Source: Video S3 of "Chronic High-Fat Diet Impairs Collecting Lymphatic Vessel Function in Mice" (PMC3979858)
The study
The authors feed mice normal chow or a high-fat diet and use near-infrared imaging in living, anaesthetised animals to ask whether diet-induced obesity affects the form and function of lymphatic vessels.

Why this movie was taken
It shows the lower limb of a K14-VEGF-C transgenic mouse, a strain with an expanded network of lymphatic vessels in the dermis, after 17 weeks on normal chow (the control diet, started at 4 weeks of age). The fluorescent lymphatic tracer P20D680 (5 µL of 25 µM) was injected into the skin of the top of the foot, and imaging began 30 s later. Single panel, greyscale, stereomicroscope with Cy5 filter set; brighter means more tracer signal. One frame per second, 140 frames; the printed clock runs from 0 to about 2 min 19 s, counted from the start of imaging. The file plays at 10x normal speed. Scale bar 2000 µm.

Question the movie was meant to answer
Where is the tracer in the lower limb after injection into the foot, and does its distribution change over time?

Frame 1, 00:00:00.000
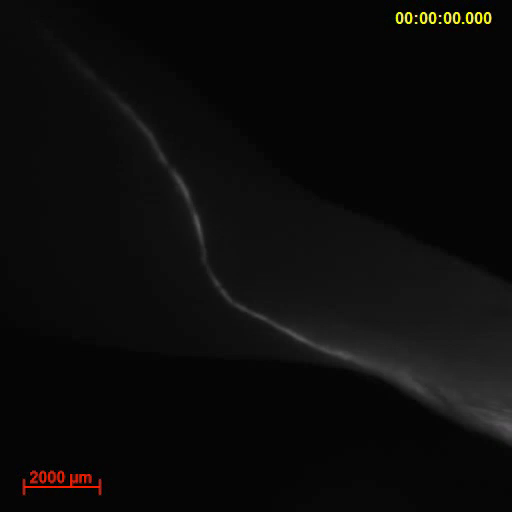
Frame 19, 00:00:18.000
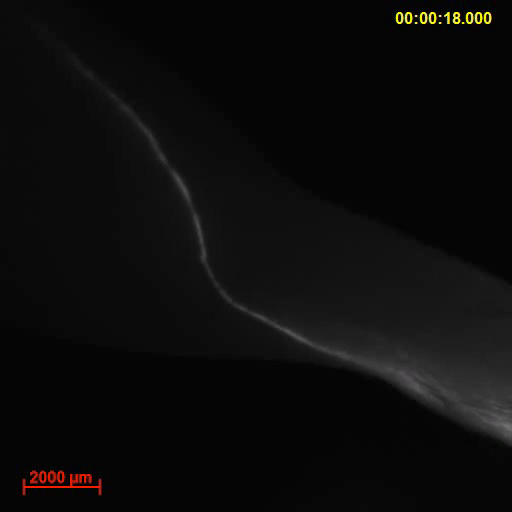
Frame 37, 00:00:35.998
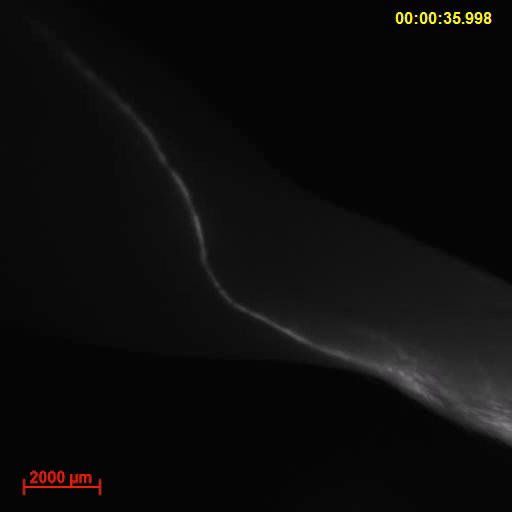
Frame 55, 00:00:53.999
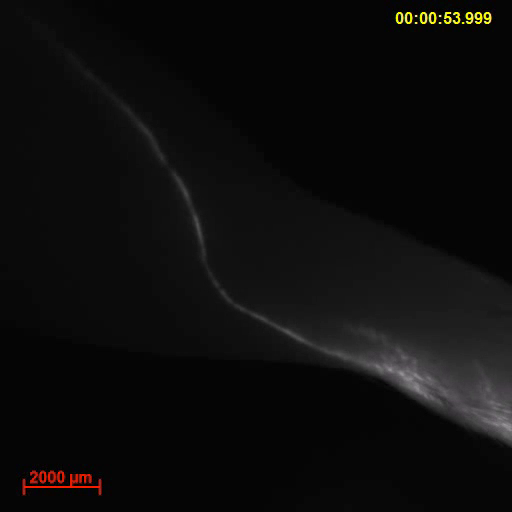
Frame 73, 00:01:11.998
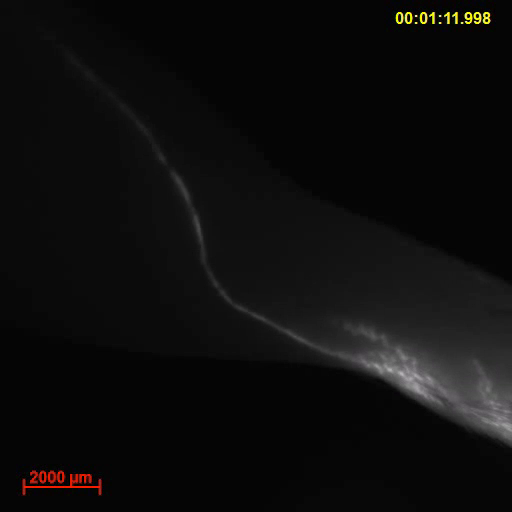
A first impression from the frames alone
The collector fills before the dermal network that should feed it. Lymph normally enters dermal capillaries first and then the collector. Here the collector is loaded along more than 10 mm in the first frame, while the mesh beside it resolves only from about 27 s and is still brightening minutes after injection. The mesh also lights up as a patch beside the collector's visible start, partly separated by a darker band from the streaks nearer the foot. The sequence suggests that tracer leaves the depot by a fast direct route and reaches this part of the plexus later, either slowly through capillaries from the foot or by backflow from the collector through poorly valved connections. The VEGF-C-expanded plexus may not be the main inlet to this collector. Skin curvature at the limb edge and scatter from the depot could exaggerate the patchiness.

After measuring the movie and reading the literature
Deep lymph vessel lit before nearby skin network
In one filmed mouse the main leg lymph vessel was already full of dye when filming began, while the fine skin network at the ankle filled over the next two minutes in order from the foot upwards, which fits two parallel routes from the injection site better than backward filling from the vessel.

Untested first: nobody filmed the depot, the first 30 s, or a direct collector injection, and there is one chow K14-VEGF-C movie. Cause is therefore inferred, and every claim below is for one animal.

What is seen is real. The collector is lit over about 12 mm from the start and its net ankle signal then stays flat (38, 34, 37), while three mesh regions rise (60 to 228, 33 to 179, 48 to 167). 'Before' means only that collector filling was over by frame 1.

The decisive question was whether the mesh fills from the foot. Brightness is confused by scatter, so I timed the fine pattern instead. Streaks nearest the foot reach 10% of their final pattern at frame 10, the dark band at 15, the lower patch at 24 and the upper patch at 51, with narrow bootstrap ranges. The dark band thus fits in sequence at this level; at 50% band and patch cannot be separated. This meets much of the reader's own refuting test and removes most of the case for an isolated island.

Three measurements go against a simple front. The right patch, nearer the foot, arrives at 41, after the lower patch. The step from streaks to lower patch, about 2.8 mm in 14 s, is faster than the upper front of 31-62 µm/s. Raw brightness rises almost together at foot edge and patch. A fast channel along the limb edge, spread before filming, or local entry from the collector could each explain these.

Backward filling from the collector is disfavoured, not excluded. Only the collector's distal end has lit skin around it, and mesh changes do not follow its pulses (p=0.27; an injected component of a quarter of the residual sd would have been seen). Steady seepage would escape that test.

The reader's point that this patch is not the main inlet is supported but ordinary. The collector does not brighten as the patch fills, and 1 of 1 other K14-VEGF-C movie fills two collectors with no mesh resolved. The paper's diagram draws branches in the foot, and an independent study places the start of a superficial drainage route on the foot pad. The mesh in frame is up-limb of that.

The source already reports the superficial spread and prints collectors beside partly filled mesh in Fig. S2 and Fig. 4E. New is only the timing. Parallel drainage from the foot is about 75% likely, local collector filling about 15%.

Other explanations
1. Local filling of the mesh from the collector or a connecting vessel, about 15%. For: patch lies beside the collector streaks, is filled before the right patch nearer the foot, and raw brightness rises early. Against: skin round the rest of the full collector stays dark; upper front runs up-limb; no pulse locking (best correlation 0.27 at lag -3, phase-randomised p=0.27; an injected component of 0.25 of the residual sd gave 0.46, above the null 95% of 0.36). That test excludes collector-pulsed steps of that size, not steady seepage. The authors did not see backflow after HFD, which does not cover this chow transgenic mouse.
2. Whole mesh present from the start but unresolved, about 5%. For: frame 1-4 texture correlates 0.54 with the later lower-patch pattern, but shifted nulls reach 0.41, inconclusive. Against: ordered texture arrival and a moving upper front.
3. Exposure, drift or scatter alone, about 2%. Against: flat collector, fine-pattern arrival. Scatter does add to skin glow (18 to 26).
Remaining about 3%: mixtures or unlisted causes.

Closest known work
Nearest is the source, PMC3979858 (opened): same animals, spread and collector-plus-partial-mesh images. Left as new: only arrival times and front speed, in 1 animal.
PMC5935665 (opened, passages): wild-type mouse hindlimb; the superficial lateral system 'started as a network on the foot pad', so inlets lie in the foot. No VEGF-C mesh, no timing.
PMC3744037 (opened, passages): rat tail; early transient of 2-5 min after a 10 µL bolus, with collectors viewed 10 cm downstream to avoid initial lymphatics. Different tissue and strain.
PMC6657912 (opened, passages): K14-VEGF-C hair follicles; no tracer kinetics in the passages returned.
Not opened, openings only: PMC13014830, PMC9272652 (human dermal backflow), PMC12648505 (valves at skin vessel intersections).

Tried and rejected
Fixed-threshold arrival maps made the patch look like an isolated island; normalised brightness and texture arrival remove most of the gap. Pulse locking of mesh to collector: not found, with a sensitivity check by injection. Pre-existing mesh in frames 1-4: inconclusive. Eight searches found no paper timing collector against plexus in K14-VEGF-C skin; non-open papers were not reachable.

